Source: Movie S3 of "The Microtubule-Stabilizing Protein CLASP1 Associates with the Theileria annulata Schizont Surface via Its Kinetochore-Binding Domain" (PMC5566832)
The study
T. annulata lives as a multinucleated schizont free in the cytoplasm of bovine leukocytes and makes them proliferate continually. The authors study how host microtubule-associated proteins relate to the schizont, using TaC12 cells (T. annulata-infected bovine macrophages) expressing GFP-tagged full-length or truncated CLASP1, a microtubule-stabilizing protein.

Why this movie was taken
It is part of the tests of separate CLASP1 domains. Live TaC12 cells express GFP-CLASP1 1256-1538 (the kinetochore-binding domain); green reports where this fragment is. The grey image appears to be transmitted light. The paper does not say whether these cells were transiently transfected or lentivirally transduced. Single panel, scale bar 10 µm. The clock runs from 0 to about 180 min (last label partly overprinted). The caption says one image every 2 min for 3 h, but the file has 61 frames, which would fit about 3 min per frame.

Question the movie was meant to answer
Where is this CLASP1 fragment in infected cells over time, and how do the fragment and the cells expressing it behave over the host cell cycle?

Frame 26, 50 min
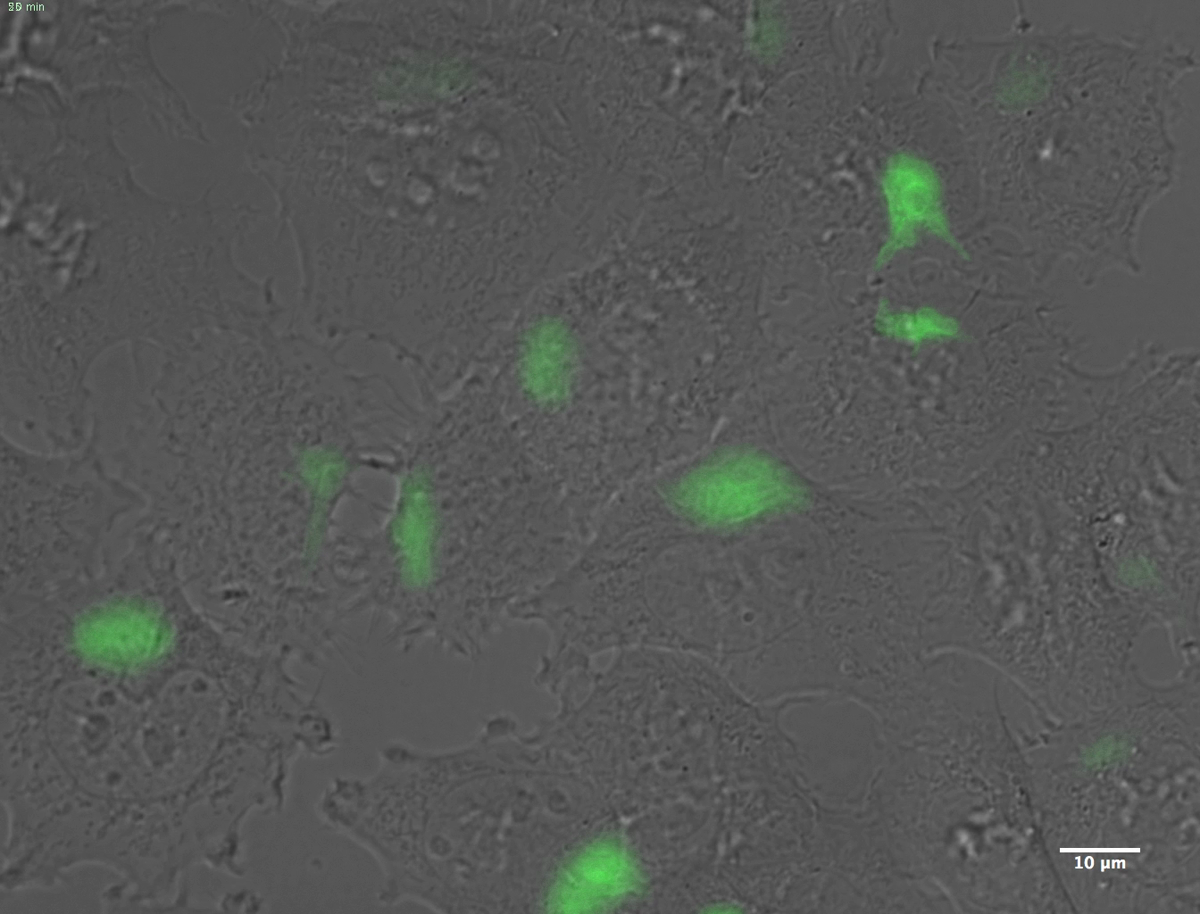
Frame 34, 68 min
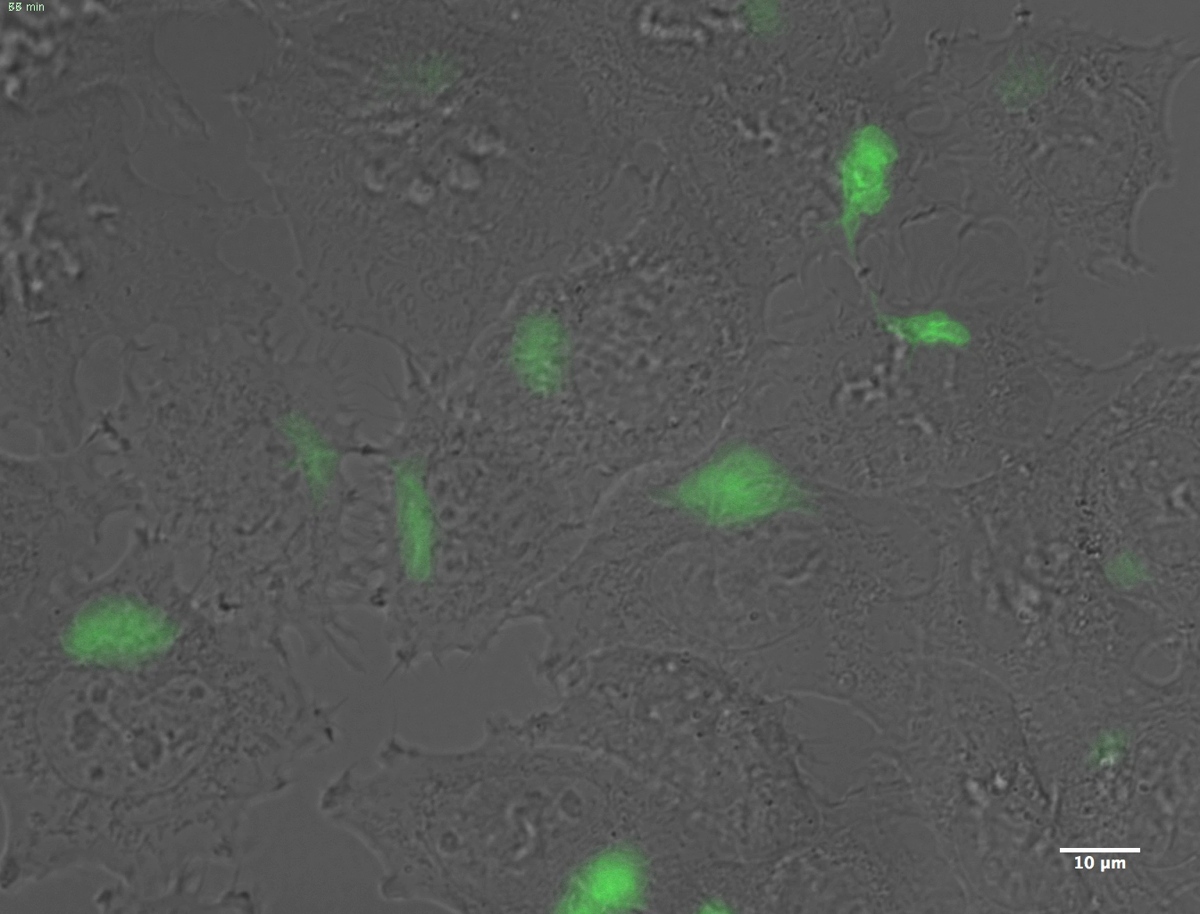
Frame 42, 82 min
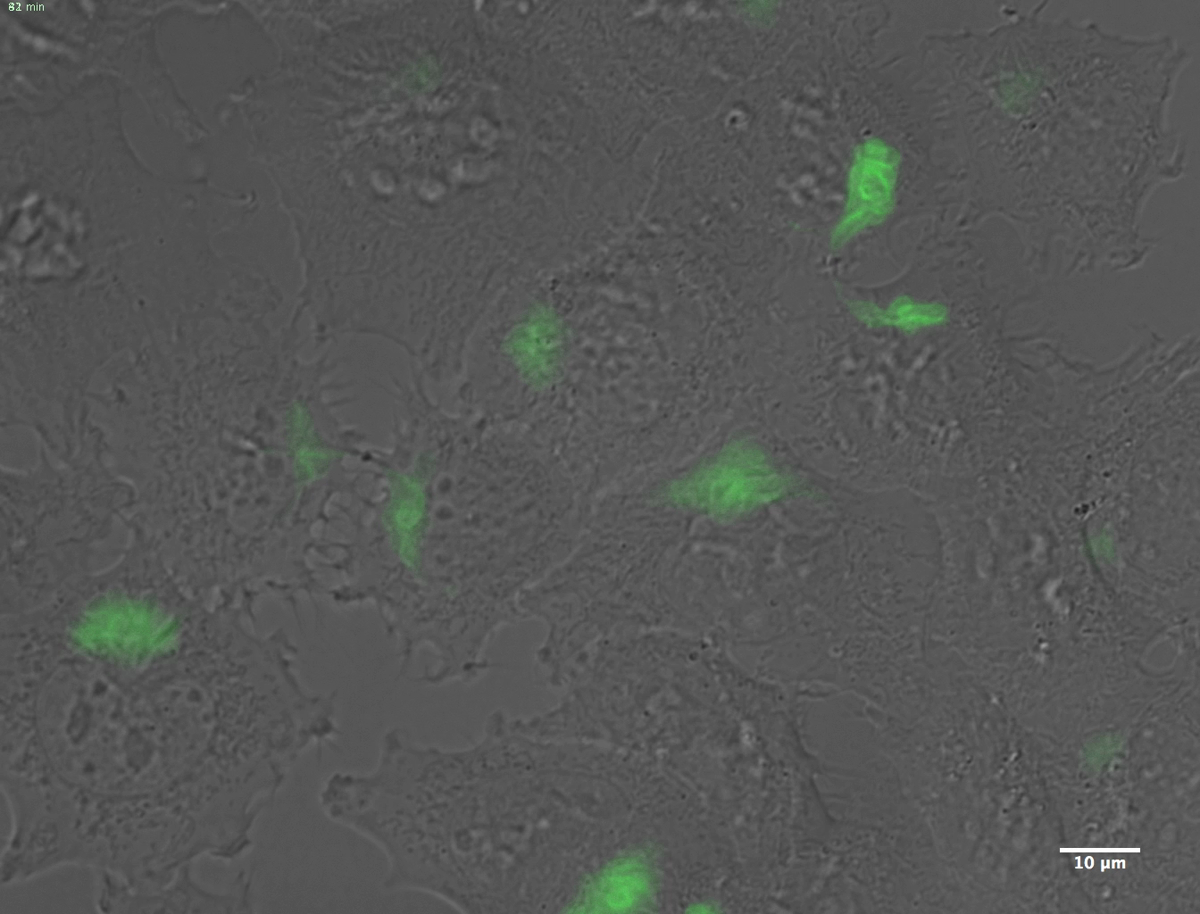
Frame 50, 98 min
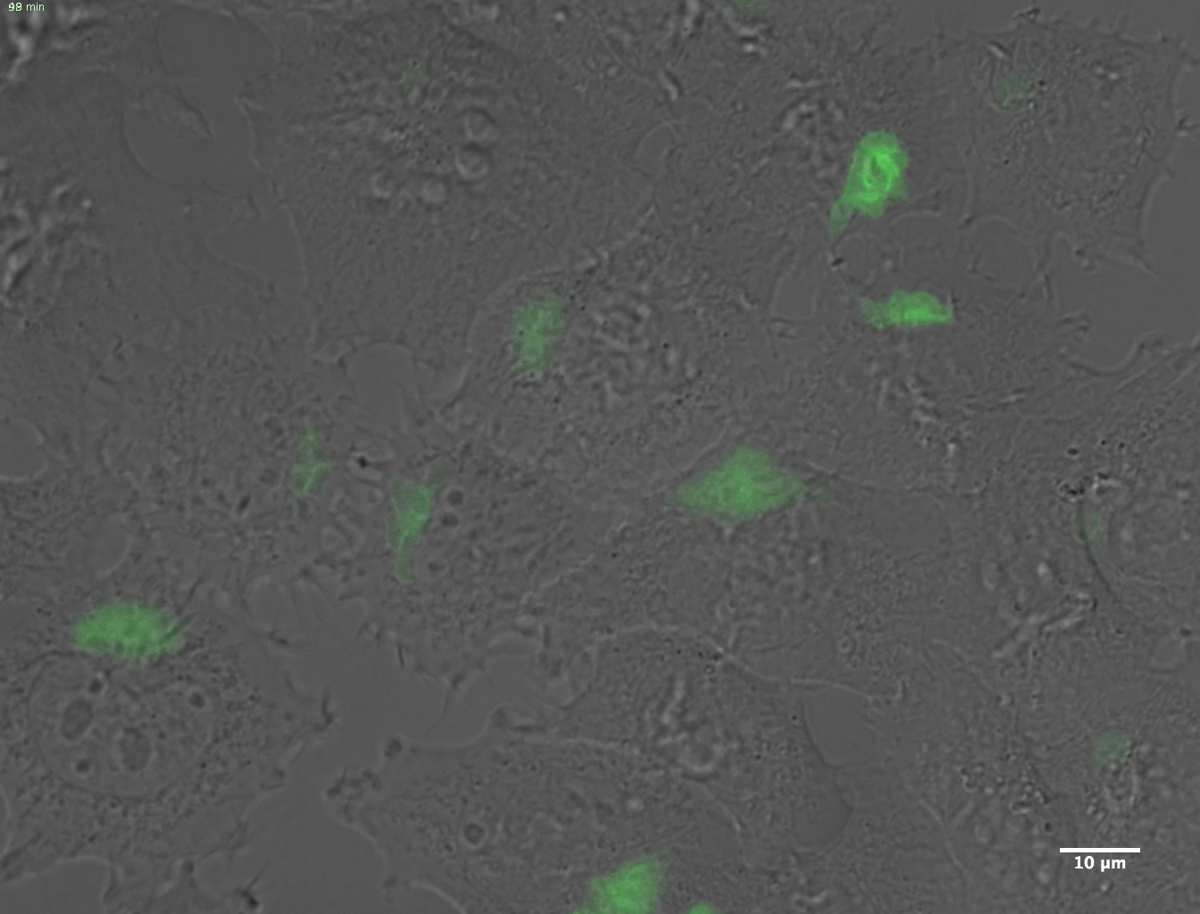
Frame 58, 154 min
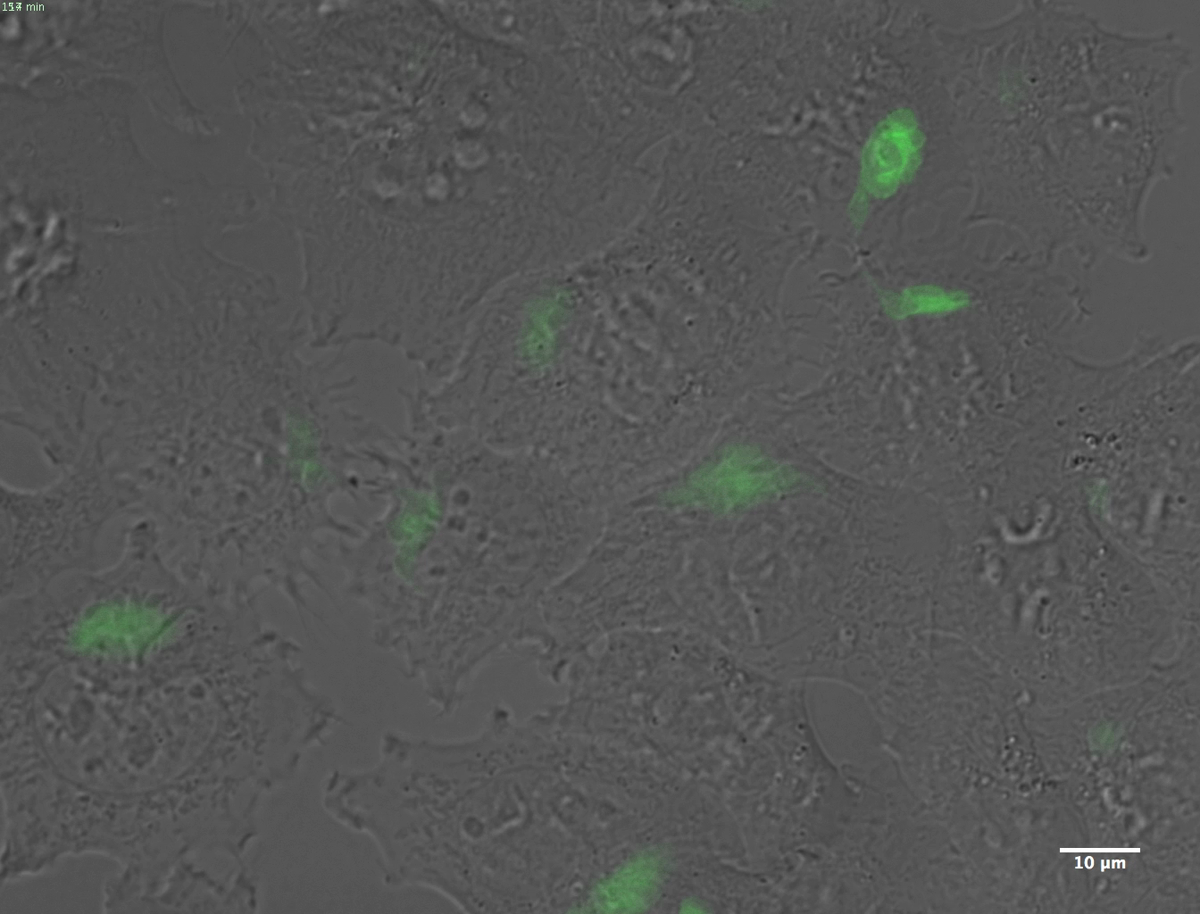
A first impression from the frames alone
Separated parasite pieces repeatedly extend toward and withdraw from the midbody long after partition. Seen: after the connecting strand parted by frame 8, tapers from both pieces point at the midbody (about frames 31-37). The smaller piece then loses its long tip, a faint thread or spur comes and goes, and the larger piece's taper becomes a dim bulb on a narrow neck. At about frames 42-50 the spacing between pieces barely changes while the tips change, so stretching by separating cells does not explain everything. Established: the dividing schizont associates with the central spindle. Inference: bridge microtubules or a residual membrane link may let the tips repeatedly attach and detach. Known partition biology does not predict contact this late.

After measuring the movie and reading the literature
Split parasite's halves still point at the midbody
After a Theileria parasite is split between two daughter cells, both halves in the two dividing cells filmed still face the bridge between the daughters, and in one of the four halves a faint thread toward the bridge clearly disappears and returns once, for reasons this single-plane movie cannot settle.

What cannot be tested comes first: this is one focal plane with no microtubule channel and no perturbation, so whether a tip shortens, tilts away or detaches is not decidable here.

Theileria annulata is divided by its host. A published account says its central section is trapped in the midbody as a narrow tube and cut with the host bridge (PMC2946958). The first reader proposed that already separated halves keep reaching back.

Two dividing cells give four halves. All four face the bridge, but only the two of the earlier pair have long tapers; in the later pair the tapers measure at most 1.6 µm. A fixed pair in Movie S4 also has pointed halves.

In the smaller half of the earlier pair, a faint tip stayed 1.94 ± 0.55 µm from the midbody in frames 24-45 while the bright edge retreated from about 3 to 7.5 µm. That suggests a held strand being drawn out. It is one half of four and depends on the threshold: a continuous 15% contour retreats too, and the faint tip moves both ways within 1-2 µm. In the later pair's right half, tip and edge withdraw together.

The thread of the smaller half then falls to zero at frames 48-49 and is back by 53. This is one full loss and return, with smaller dips later. Body signal and spacing are nearly constant, so the reader is right that bleaching and stretching do not suffice. Focus is unsettled: thread follows sharpness overall (rho 0.51), yet sharpness during the loss equals that of frames with a thread. The background is clipped to zero, so a small dimming could erase a faint thread. Nor is full parting by frame 8 proven, as a thinner tube would be invisible.

The clock is a 1-min and a 2-min label printed over each other, so the file covers 120 min, and frames 24-61 about 74 min.

The paper uses the movie to show that the fragment tracks the parasite without harming division. FIG 2F and S3C show strands in fixed cells. I found no account of later tip behaviour in passages read, and a review calls these final stages open.

My reading: a drawn-out remnant on the bridge axis, about 0.55; true withdrawal and re-extension, about 0.2. What is new beyond PMC2946958 is small: a live view of one pair's tips after parting. Fast z-stacks with tubulin and a schizont membrane marker, then bridge cutting, would decide.

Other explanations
1. True tip withdrawal and re-extension along the bridge (first reader), about 0.2. For: 1 full loss-and-return, body level and spacing stable; sharpness at 48-49 not below that at 43-44. Against: one half, one event; one plane; clipped background; repeated attachment and detachment not seen directly.
2. Never fully parted: a thin tube below the display threshold, about 0.3, overlapping the best explanation. For: trapped tube in print; p104 dots between halves in S4. Against: no continuous green through the midbody after frame 8. Separation at frame 8 is not proven.
3. Focus, tilt or clipping explains the loss and return, about 0.4 for that event. For: zero-clipped background, sharpness correlation and slightly lower texture. Against: sharpness at 48-49 matches 43-44, and midbody contrast is steady. It cannot explain the bright tapers.
4. General schizont shape change, about 0.15. For: spurs also form away from the bridge (upper right prong 24-28, lower downward spur 26-39). Against: bridge-facing tapers last longer.
5. Fragment on bridge microtubules rather than parasite, about 0.05. Against: continuous with the schizont; the fragment is reported on its surface.

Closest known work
Nearest: PMC2946958 (opened, passages): central part of the schizont trapped in the midbody as a narrow tube and cut in abscission; schizont division called apparently passive. Same: parasite at the midbody late in cytokinesis. Left as new: a live account of the halves' tips after visible parting, in one pair, including one thread loss and return.
PMC5566832 (source, opened): the strand in fixed cells; no tip dynamics.
PMC7002307 (opened): the same fragment tagged with mCherry live through telophase, and SIM of late cytokinesis; passages read are on RanGAP1.
PMC6033098 (opened): GFP-CD2AP on the schizont live; no tips in passages read.
PMC3649978 (opened): EB1 on the schizont; no midbody tips in passages read.
PMC2880791 (opened): gp34 often at the midbody in T. parva-infected T cells, not in T. annulata macrophages.
PMC8096294 (opened, review): final stages of cytokinesis and abscission worth further investigation.
PMC2893098 (opened): centrioles sometimes travel to the bridge and back; an analogy only.

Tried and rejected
Largest-component tip tracking broke up faint threads; replaced by radial profiles, whose answers depend on threshold. Bleaching as sole cause of loss rejected. Joint movement of the tips not found (rho 0.15). Focus tested: correlated overall, but not lower at the loss than in frames with thread; unsettled. No repeated or frozen frames: every frame-to-frame difference is above 4. Faint neighbouring cells failed as controls because they clip toward zero. Pair B does not repeat the long tapers by measurement.

